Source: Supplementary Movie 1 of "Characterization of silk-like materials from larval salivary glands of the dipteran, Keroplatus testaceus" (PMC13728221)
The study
The authors collect larvae of the fungus gnat K. testaceus from bracket fungi and decaying conifer wood in the Czech Republic, and study the structure, composition and mechanics of two secretions of their labial salivary glands, a mucus web and a cocoon.

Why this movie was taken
It is the behavioural part of the description, showing a living larva on a fungal surface, the setting in which the mucus web is made. There is no stain or fluorescent marker and no experimental treatment is stated; it is a colour reflected-light view. It is one panel, a screen recording of the PROMICAM 3-5CP camera software (grey side panel with settings; "movavi" is a video-editor watermark). The paper uses this camera on an Olympus SZX16 stereomicroscope, though not stated for this movie. No scale bar, clock or frame interval is given; many frames are repeats (about 315 distinct of 687). Which way gravity acts cannot be read from the picture.

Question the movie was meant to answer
What does the larva do on the fungal surface, and how does it interact with the surface and with any mucus present?

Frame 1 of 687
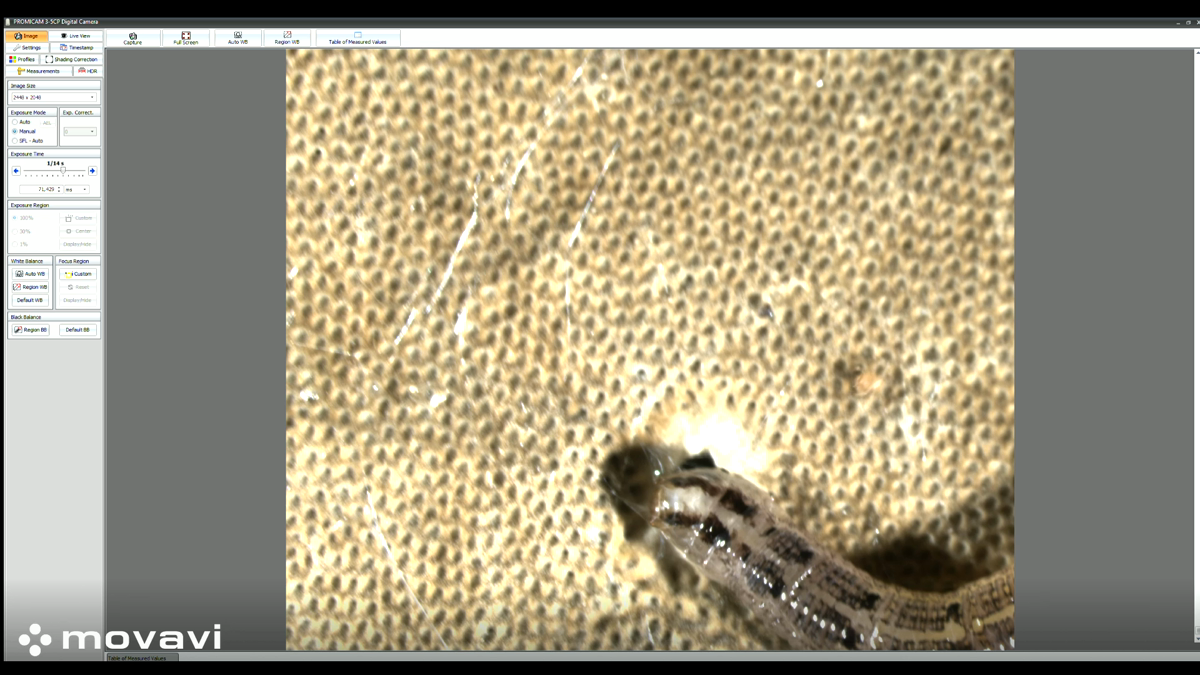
The system is a legless fungus gnat larva on the spore-bearing underside of a bracket fungus, where each dark pit is the mouth of a tube lined with spore-producing tissue. In fly larvae generally, body-wall muscles work against pressurised body fluid to extend, shorten and bend the body. The labial salivary glands open at the mouthparts, so moving the head can also place secretion. Keroplatid larvae live in webs and eat either fungal spores or small invertebrates caught there (PMC9836719); the authors describe this larva as feeding on the fungus, producing mucus and eating it with spores. The movie asks how the larva uses the surface and its mucus.

At the start the larva is curved over the pores, and the broad shadow beside it suggests that part of its body is held clear of the fungus. The blunt end in view is probably the anterior, with the small head tucked in or turned down, though no mouthparts can be made out. Fine strands cross the shadow at this tip, consistent with mucus attached there, and glossy threads already lie over pores well away from the body, so secretion was probably laid down earlier. Bright glints along the cuticle fit a wet, mucus-coated skin, but smooth cuticle would also shine. One frame cannot show whether the larva is secreting, feeding or moving.

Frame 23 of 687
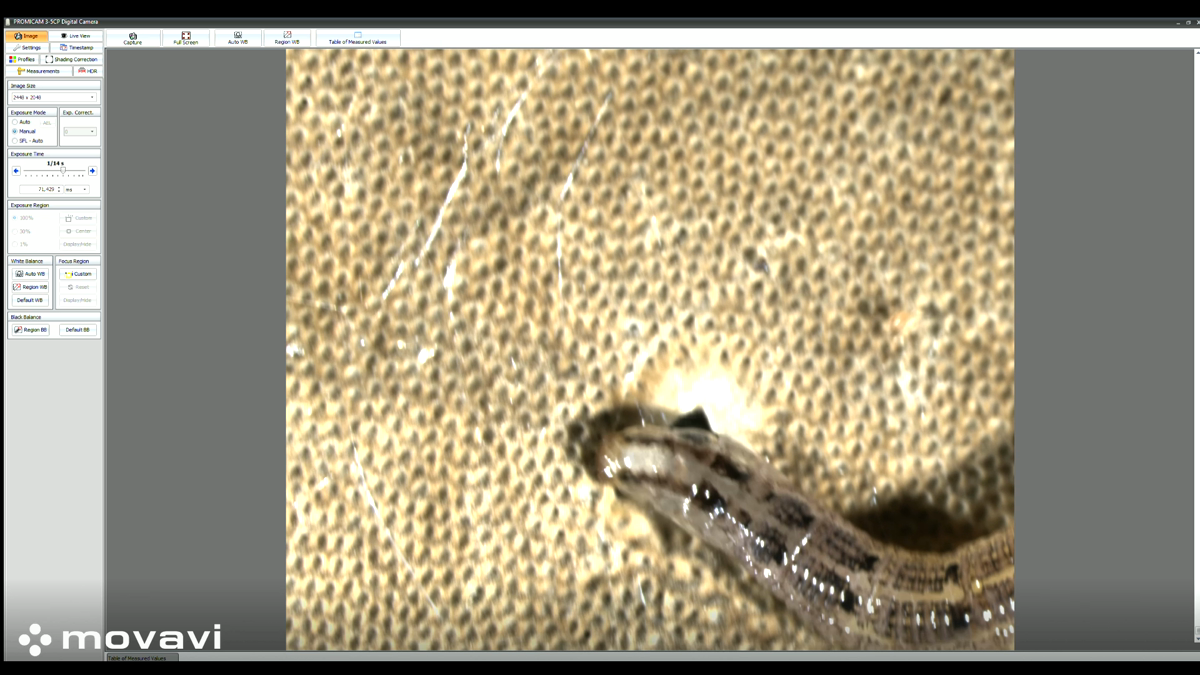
The larva is reaching forward over the pores. Its tip advances quickly at first, nearly stalls, then advances again, while the bend farther back stays almost in place; the whole fungus shifts in the view, but the tip gains ground against the pores themselves. This fits local lengthening or straightening of the front segments, probably with body-wall muscles squeezing pressurised fluid forward, rather than the whole body crawling. The tip also closes on its own shadow, so the front may be lowering toward the fungus. Leading with this end supports its being the head, though mouthparts remain hidden.

Fine strands span the shadow as the tip moves into that space, and glints gather on the tip. The larva may be pushing along existing mucus, but no strand can be seen being newly drawn out, so secretion remains unproven. Beyond the larva, a small orange body with a dark spot beside it, probably its shadow, moves steadily across about two pore spacings. It is probably another small animal walking, since debris should stay with the fungus unless a thread drags it.

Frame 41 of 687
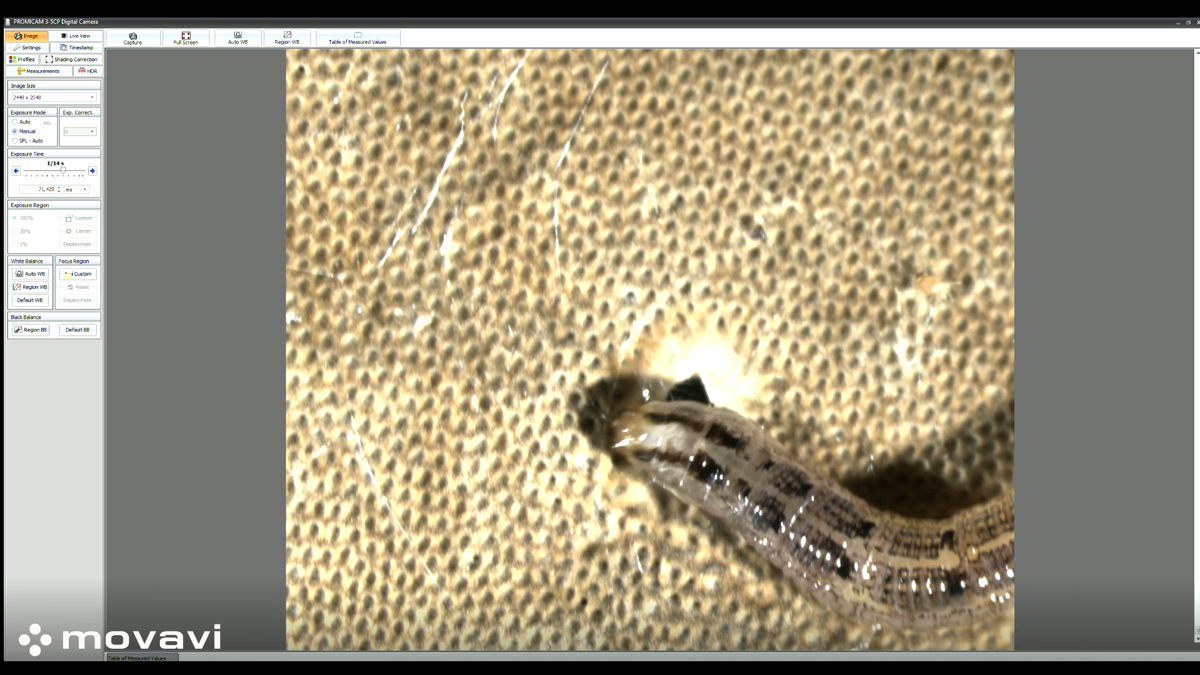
The larva has stopped reaching and now draws its front end slightly back. Measured against the pores, the tip holds its ground at first, then retreats in two small steps with a pause between, while the bend farther back stays nearly fixed to the fungus. This suggests that the front segments are shortening or tucking, probably by longitudinal muscle contraction, while the rear body serves as a brace. Most of the apparent upward travel belongs to the whole view, so the larva has not crawled.

The tip narrows to a wet-looking glint, and a short bright strand shows in the shadow beside it. The larva may be testing or tugging mucus with its mouthparts, but a reflection from a turning head would look similar, and neither secretion nor feeding is visible.

The orange body keeps moving away from the larva at about the same pace as during the larva's reach, along a gently curving path, with its dark spot still beside it. A pace that ignores the larva's reversal fits an animal walking on its own better than debris pulled by the larva's mucus.

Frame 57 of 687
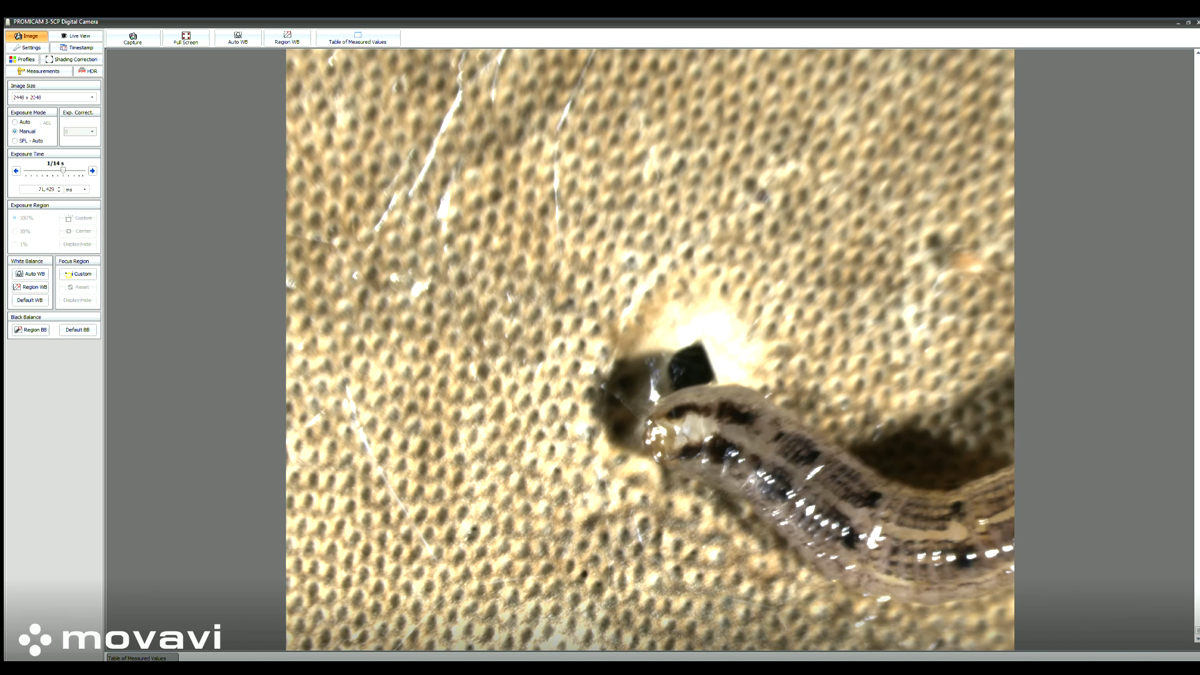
The larva continues withdrawing its front end, now mainly in one pull: the tip first holds still, snaps back, then nearly stops. Displacement is greatest at the tip, smaller in the next segments and slight at the bend, so the front body is shortening against an anchored rear, probably by longitudinal muscle contraction. The end then rounds from a taper into a blunt, amber, glistening tip, consistent with the head being tucked in or turned toward the viewer; mouthparts remain unresolved.

As the tip retreats, the short strand in its shadow becomes a longer, brighter strand or film, with finer lines running to the tip. This strengthens the case that the head is attached to mucus and may be stretching it. Whether this is fresh secretion or older web catching the light cannot be decided.

The orange body keeps its steady pace, and its path now bends, although the larva's tip snaps back and stops. That independence makes a walking animal the likeliest reading. The dark spot still travels with it, as the shadow of a body standing clear of the pores would.

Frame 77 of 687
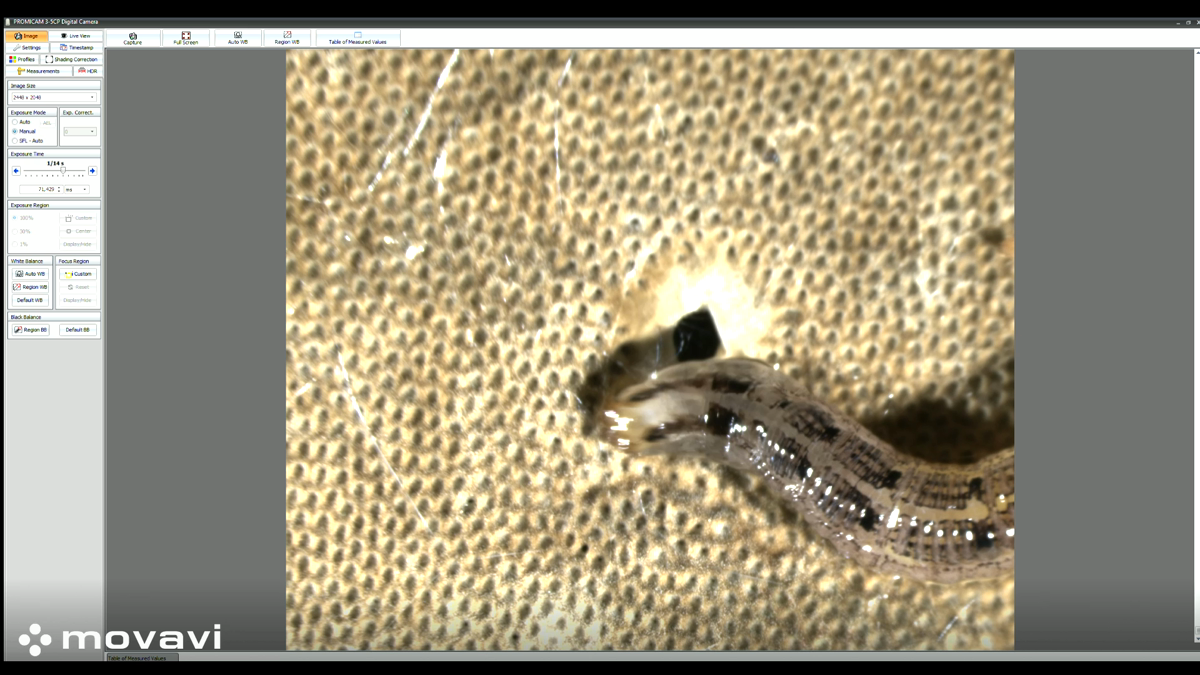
The larva reverses its withdrawal: it first dips its head sideways, away from the dark hole, then pushes the front end out again. Relative to the pores, the tip gains most ground during this early swing and then slows, while the pale, unpigmented front region lengthens and the bend behind stays nearly in place. Muscles along one flank probably shorten to aim the head, and the front segments then extend from a braced rear body, probably as circular muscles narrow them and body fluid is driven forward. Repeated reach and withdrawal from a fixed base looks more like local probing than travel.

As the head dips, a domed, amber, glossy end comes into view ahead of the dark body stripes, as a head capsule would when untucked, strengthening the reading of this end as anterior. By the last frame it looks pale and streaked, which may be motion blur.

The bright strand near the tip fades early in this extension, leaving only fine lines that keep their place beside the body. Mucus may have slackened, but a changed reflection is equally plausible, so the case for stretching is weak here. Neither secretion nor feeding is visible.

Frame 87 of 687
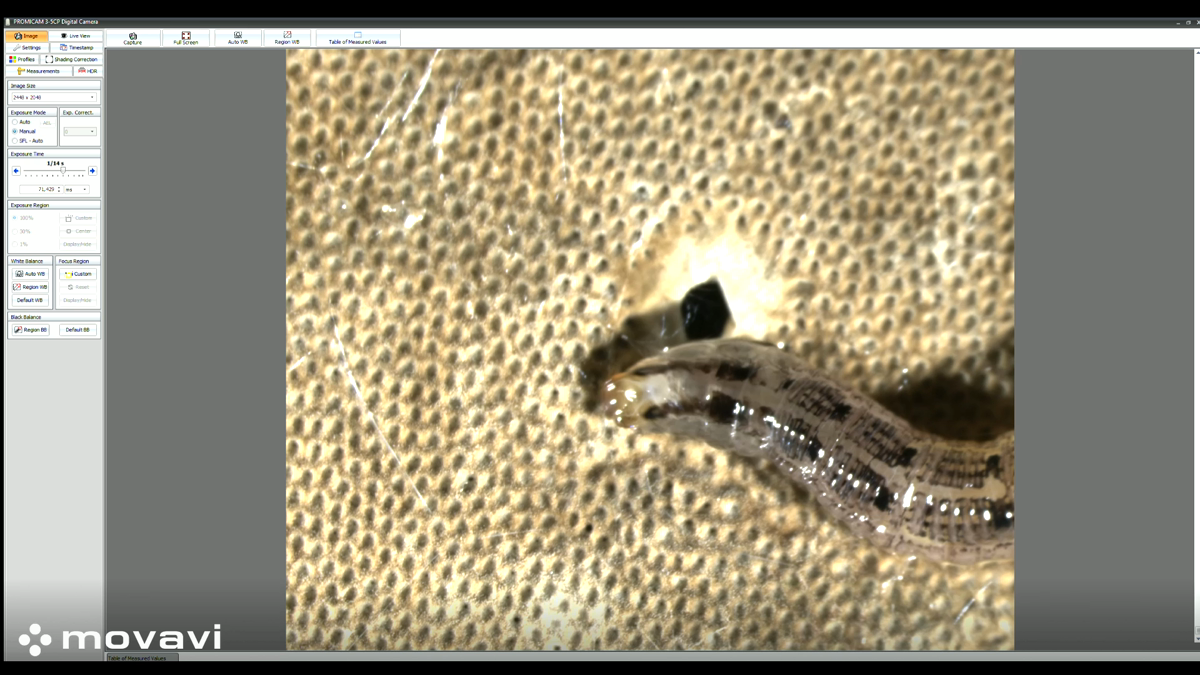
The larva finishes its reach and holds the head out, with only small adjustments. Against the nearby pores, the head gains a little more ground at first, pauses, then slips back slightly, while the striped body behind mostly moves with the fungus as the view shifts. The front segments are probably keeping their extension through sustained body-wall tension and fluid pressure, with the rear still acting as a brace.

As the head slows, its streaked highlights resolve into separate points on a rounded, translucent amber tip with a darker rim. That supports motion blur as the cause of the earlier streaking, and a smooth head capsule as the structure seen. A brief tilt toward its shadow partly reverses, which fits probing, though a change in height could look similar.

No strand visibly lengthens from the head, and the mouthparts remain unresolved. The pause could allow touching, feeding or mucus placement, but none is shown.

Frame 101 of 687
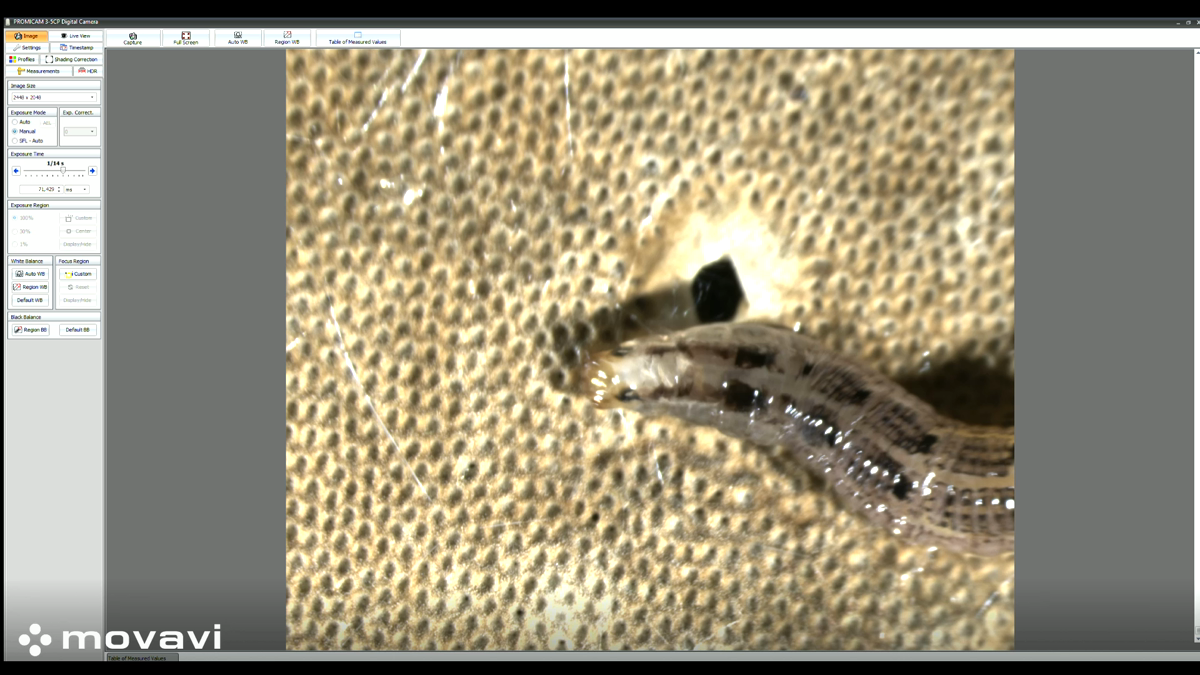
The larva moves from holding its head out to working it over the pores, then reaches farther. Relative to the fungus, the head stays close to its earlier position while it turns, then gains ground late; the striped body behind moves mostly with the fungus. The front therefore extends again from a braced rear. The down-bent front straightens and the pale area between its dark stripes opens out, probably because body-wall muscles relax on one side of the bend while fluid pressure pushes the segments forward. A slight roll would also expose more of that area.

Midway, fine bright strands cross the shadow just ahead of the head, then largely disappear as it advances. The mouthparts may be touching or shifting mucus there, but the strands are too brief to separate new secretion from old web catching light. Head highlights streak in changing directions, which fits repeated small head movements. By the end, creases cross the pale skin, suggesting that this soft region folds as the head works. No feeding is visible.

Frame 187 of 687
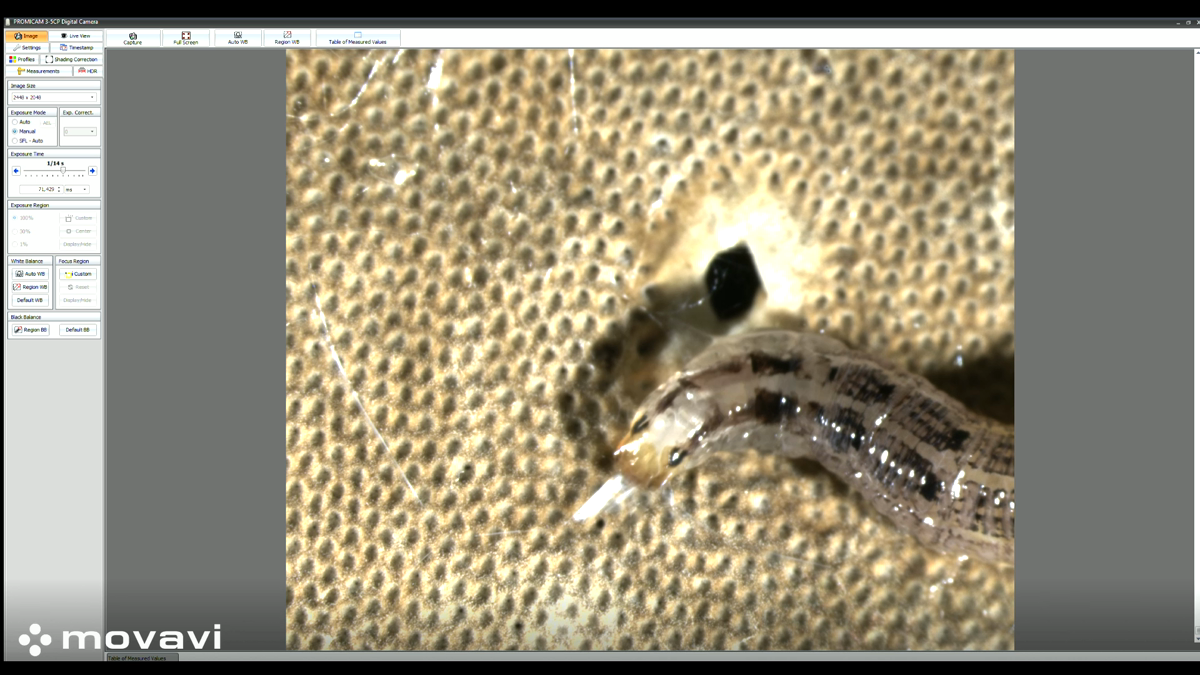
The larva stops reaching straight ahead and swings its head to the other side, onto a mucus band over the pores. The head draws back unevenly, then turns and extends again late, while the body behind changes much less. The front arches, probably because longitudinal muscles shorten on the inside of the curve. The amber head capsule, flanked by paired dark marks, is now clear, confirming this end as anterior.

The mucus first shows as a faint haze beside the body, then as a broad, bright band that persists. Its far end stays almost fixed against the pores while the exposed length shortens and narrows as the head arrives. This is the best evidence yet of the head meeting anchored mucus. It probably tightened or tilted an existing sheet into the light; newly drawn secretion should lengthen from the mouth, and this band does not. Fine loops beside it and strands across the shadow suggest a wider web. Mouthparts remain unresolved, so gripping, feeding and adding secretion all remain possible.

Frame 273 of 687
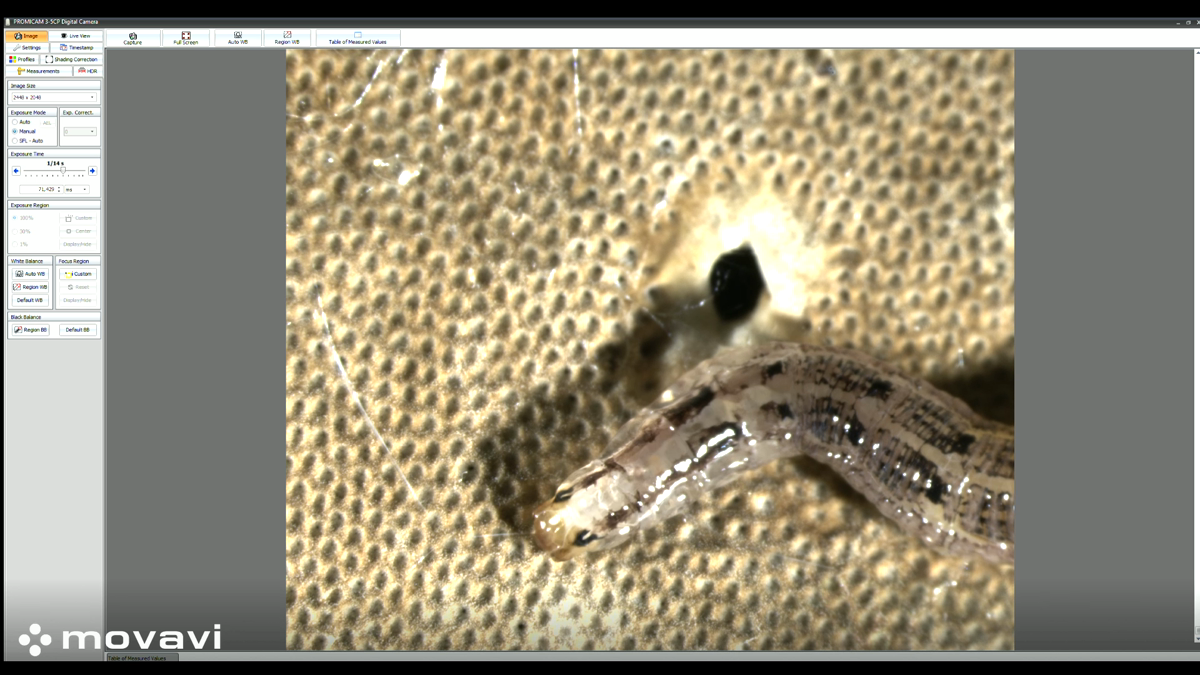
The larva pushes its head along the mucus band and past the place where its far end met the fungus. The fungus barely shifts, so this is real progress. The dark front markings lengthen and move forward while the rear body stays almost put, so the front segments are stretching from the braced rear, probably driven by fluid pressure.

The advance carries smaller head strokes. The pale skin behind the head bunches into cross-folds, smooths as the head extends, then folds again. Head-retractor muscles probably shorten and release this soft collar, as expected if the mouthparts are working the surface.

Before the advance, the band is joined by a second bright strip, both converging on the head. This strengthens the case for mouth contact with a sheet or cords. The strips then dwindle, leaving a fine thread ahead. The larva may have gathered, swallowed or flattened the mucus, but lost glare could explain it too. No strand trails from the mouth, so fresh secretion remains unshown.

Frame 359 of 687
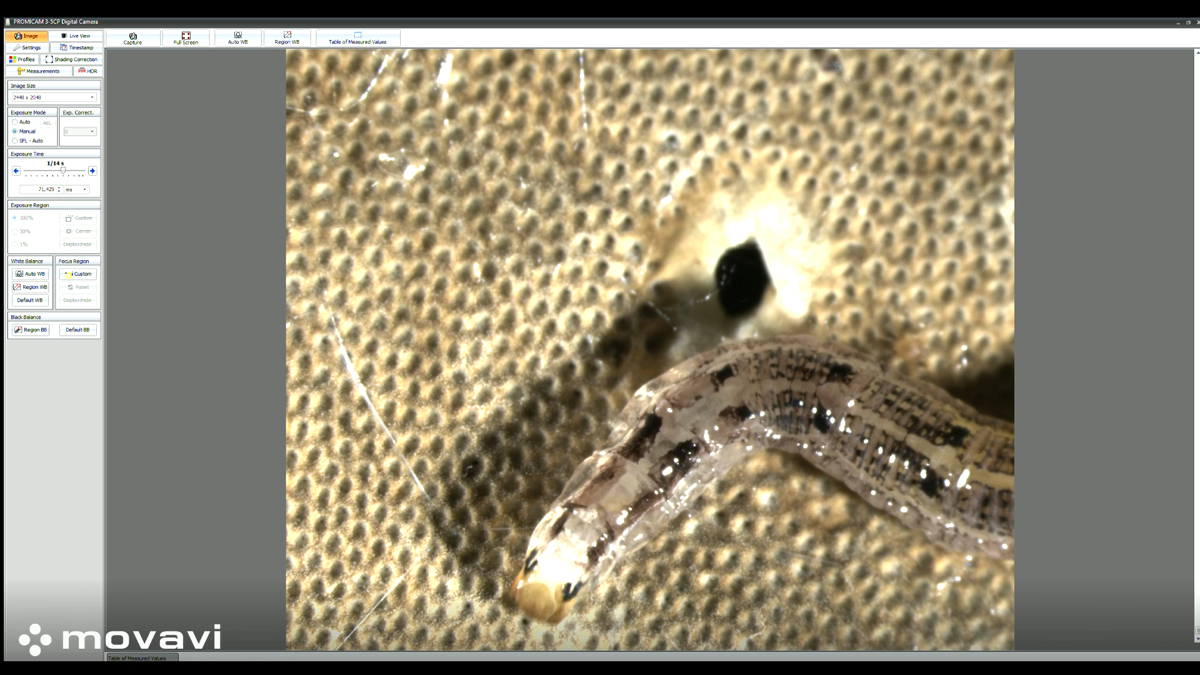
The larva leaves the spot it was working and probes a new patch of pores. Its head first draws back and tilts, with glare gathering on the capsule, then reaches out briefly a little farther than before. It next swings quickly toward the inside of the body bend, pauses, pulls back slightly, and extends again in a long reach. Longitudinal muscles probably shorten along one flank to aim the head, then fluid pressure drives the reach.

This reach involves more of the body than before: as the head swings, the first banded segment at the bend slides forward by nearly two pore spacings, while the one near the rear edge of the view moves much less, and the skin between them lengthens. The rear therefore still acts as a brace, and the larva stretches without clearly crawling.

A fine thread stays across the shadow at the abandoned site, so at least some mucus was left behind there, although it was already present before the swing. Another short thread beneath the head flashes and fades in one fixed place among the pores, so it is web on the fungus. No strand follows the swinging mouthparts, so this resembles searching or grazing more than visible spinning, and feeding remains unseen.

A small orange body emerges beside the larva's shaded flank and creeps toward the dark hole, with thin pale projections at its front that may be legs or antennae. It is probably a small arthropod like the one seen leaving earlier, and the larva's reach does not change visibly as it passes.

